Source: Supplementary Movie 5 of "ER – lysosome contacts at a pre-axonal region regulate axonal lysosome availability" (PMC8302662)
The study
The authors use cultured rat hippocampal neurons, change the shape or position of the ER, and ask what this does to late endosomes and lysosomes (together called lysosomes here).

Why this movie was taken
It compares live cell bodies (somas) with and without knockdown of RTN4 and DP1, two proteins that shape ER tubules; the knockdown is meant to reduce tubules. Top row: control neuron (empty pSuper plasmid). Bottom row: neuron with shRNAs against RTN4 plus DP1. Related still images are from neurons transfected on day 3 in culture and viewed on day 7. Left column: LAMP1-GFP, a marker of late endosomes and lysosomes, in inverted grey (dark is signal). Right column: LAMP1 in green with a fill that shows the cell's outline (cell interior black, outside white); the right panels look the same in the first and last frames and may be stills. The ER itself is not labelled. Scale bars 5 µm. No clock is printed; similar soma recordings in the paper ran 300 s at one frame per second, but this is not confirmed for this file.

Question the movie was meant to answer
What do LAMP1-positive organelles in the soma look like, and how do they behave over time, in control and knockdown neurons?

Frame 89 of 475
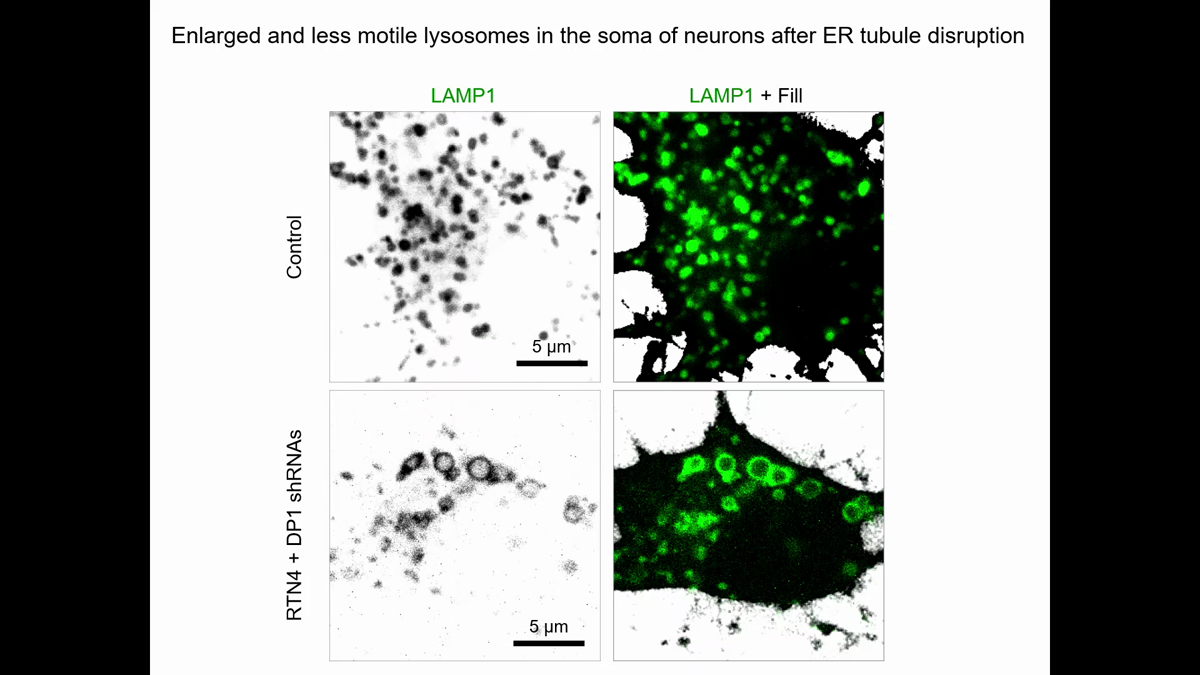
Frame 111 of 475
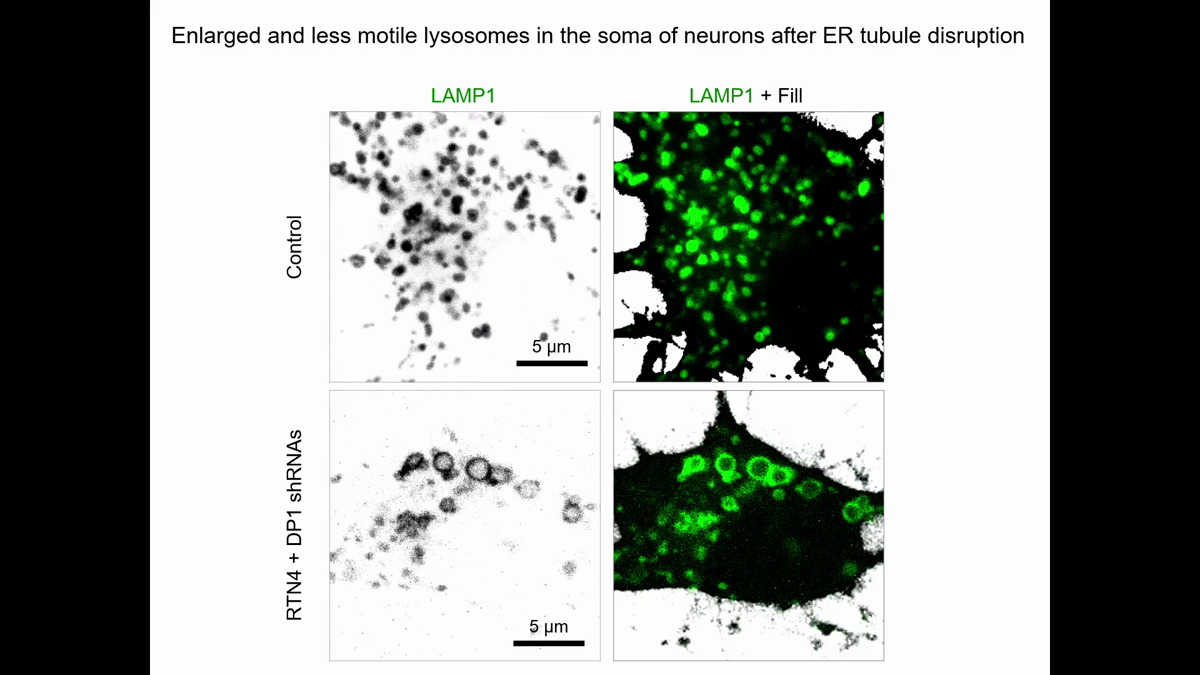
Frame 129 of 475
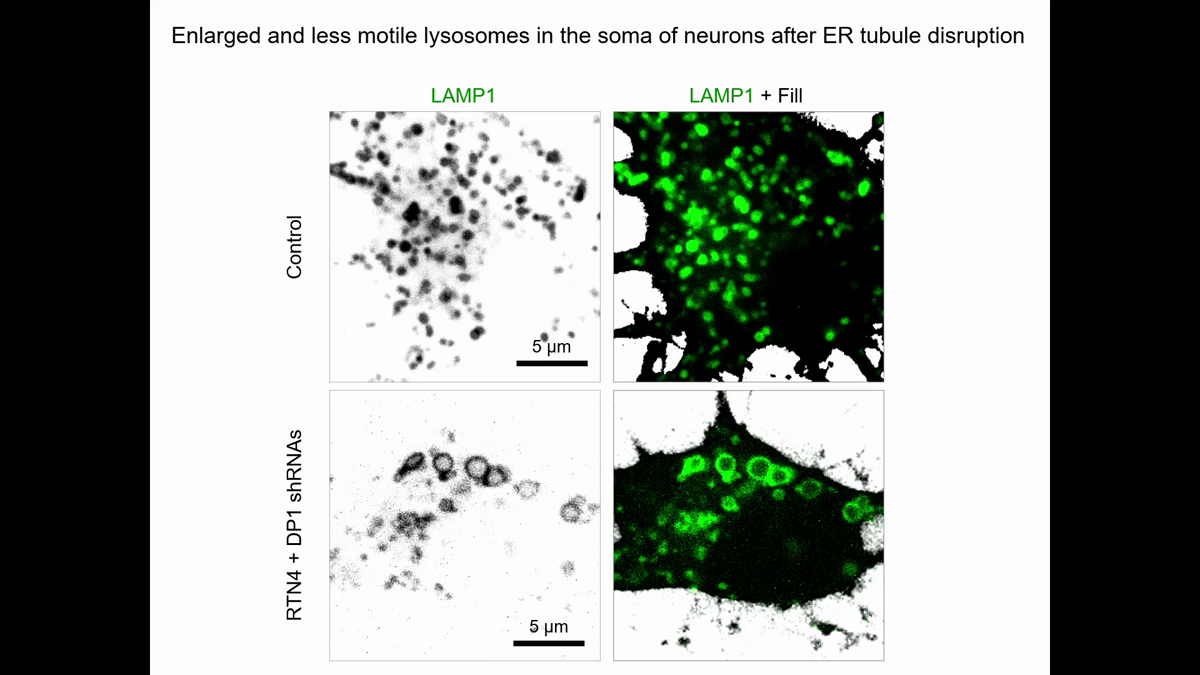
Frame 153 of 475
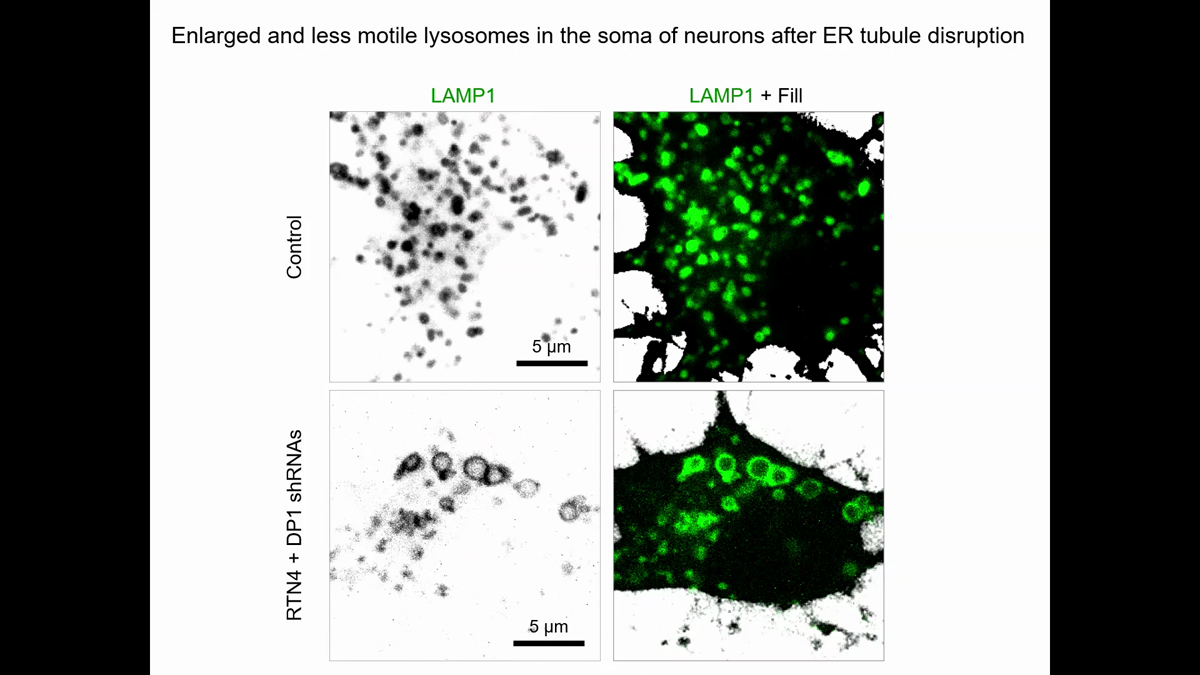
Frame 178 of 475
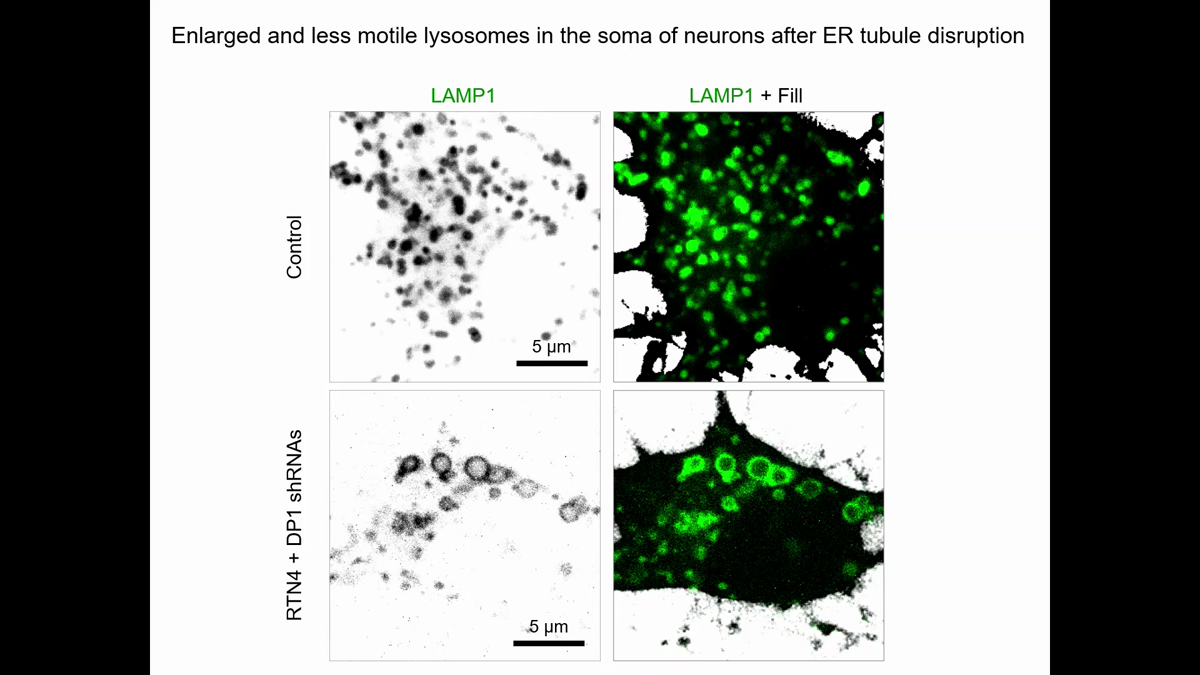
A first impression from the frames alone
A swollen ring accumulates small docked lysosomes that roll on its rim without enlarging it. Seen: small LAMP1 organelles appear on this ring at about 89, 153 and 374. They stay in contact to 468, and two shift around the rim, most clearly between 204 and 236, while the ring keeps its diameter. Established: late endosomes and lysosomes tether before fusion and can exchange content through brief, partial fusion. Inference: tethering seems intact while full fusion or separation is stalled. That fits poorly with swelling by ongoing excess fusion, at least during this recording. It could also be incomplete fission.

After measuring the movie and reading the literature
Small lysosomes linger beside a swollen lysosome
In a neuron whose tubular endoplasmic reticulum was disrupted, three of four small lysosomes seen beside one swollen lysosome stayed as separate objects until the recording ended, after one to four minutes, but the movie cannot show whether they are tethered, partly joined or simply crowded.

What the finding most needs is missing. One LAMP1 label in one plane cannot show tethering, membrane continuity or content exchange; control cells lack comparable large rings; and the one test of binding I could run, shared small movements without a ring mask, did not support it.

What is seen is this. The recording is 301 images at one per second. At one swollen lysosome in the knockdown soma, three of four small companions remain to the end. A, pale and at upper right, is there by about 45 s. B joins, apparently from the right, at about 85-95 s. D reaches upper left by about 230 s, after a dense body swings round the upper rim. A fourth visits at 52-75 s and is lost.

Only B is shown to move round the rim by its own motion: about 85 degrees and 1.1 µm between 124 and 150 s. A's apparent roll arises because the ring moves while A stands still. A was not clearly new at frame 89, and D arrived before frame 374.

The ring did not strictly keep its size. Its apparent diameter rose from about 1.07 to 1.20 µm, while two other rings changed little. Brightening suggests a focus change, but growth is not excluded. B's signal fell and the ring's rose somewhat, which partial transfer, focus or bleaching could each produce.

One Movie 7 knockdown ring, selected because it had a companion, behaves alike: a small body with its own SirLyso signal moves about 95 degrees round it and stays distinct, while lumen area shows no trend. That makes two rings in two somas; frequency is unknown.

I favour prolonged docking without full merger, at about 45%. Crowding or depth overlap, incomplete fission and partial fusion remain open. In HeLa cells lysosomes tether for about 62 s and mostly separate rather than fuse (PMC9437119). Contacts of 200 s or more look long beside that, but the cells differ and that measurement stopped at 120 s.

The source paper covers much of this. It reads small attached bodies as failed fission (Fig. 4h,i), reports fewer fusions as well as fissions, suggests enlarged lysosomes fuse less readily, and also shows fusions in knockdown cells (Fig. 4f,g). I did not find arrival, rim travel and persistence described in the parts I read; Supplementary Fig. 3a was read only as a legend. What is left is a small descriptive extension. Nothing here argues against swelling by fusion over days, and no effect of ER loss on docking was tested.

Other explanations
(1) Crowding, confinement on shared tracks or overlap in depth, no tether: ~25%. For: A fixed in the laboratory frame; no mask-free co-motion for B. Against: B follows the rim, as does the Movie 7 companion.
(2) Incomplete fission, the authors' reading of similar pictures (Fig. 4h,i): ~20%. For: bodies stay attached for tens of seconds; D has a tail. Against for B: it seems to come in from the right at ~83-95 s; a streak joins it at 84-88 s, so its origin is uncertain.
(3) Partial fusion or an open neck: ~10%. For: B's signal falls and ring signal rises. Against, weakly: the Movie 7 companion keeps its own SirLyso spot (180 to 158, dipping to 117), but SirLyso in both partners cannot exclude exchange.
(4) Display artefact or repeated frames: rejected; regular padding removed.
'Fits poorly with swelling by excess fusion': not supported; one ring over 300 s with a slight apparent size rise cannot test swelling over days.

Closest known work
Nearest: PMC9437119 (opened, part): HeLa LAMP1 pairs tether 62.2 +/- 4.5 s, most untether within 120 s rather than fuse; Rab7(Q67L) prolongs tethers. Same: contact without fusion. Differs: HeLa, no ER-shaping knockdown, durations capped at 120 s. 
PMC8302662 (opened, source): same cells; attached small bodies read as failed fission, and fewer fusions; does not, in the parts read, describe incoming bodies that stay and travel round the rim.
PMC8186482 (opened by keyword): VAMP7/VAMP8 loss gives LAMP-carrier vesicles tethered around multivesicular bodies by EM; similar arrangement, different cause.
PMC12143387, PMC5412567 (abstract openings only): HOPS-dependent locked clusters; failed ER-endosome fission with abnormal lysosomes.
Left as new: the description at two rings of companions that stay separate while moving round the rim of an enlarged lysosome in knockdown neurons.

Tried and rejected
First ring fit gave no output; faster version used. Two scripts failed (part of 28) and were redone. Automatic tracking of A and the dark dot jumped to neighbours and was discarded; A's position is from sector centroids. Masked co-motion of B (0.40, 0.78) rejected because the mask moves with the ring; the mask-free version went against binding (B -0.30; A 0.46 over 150-300 s but 0.06 over 235-300 s; B against another ring 0.41), has noisy edges and no positive control, so it does not disprove it. Growth on arrival: no step seen, but a slight rise. Other rings in this soma were not scored for companions; Movies 6 and 9 were not quantified.

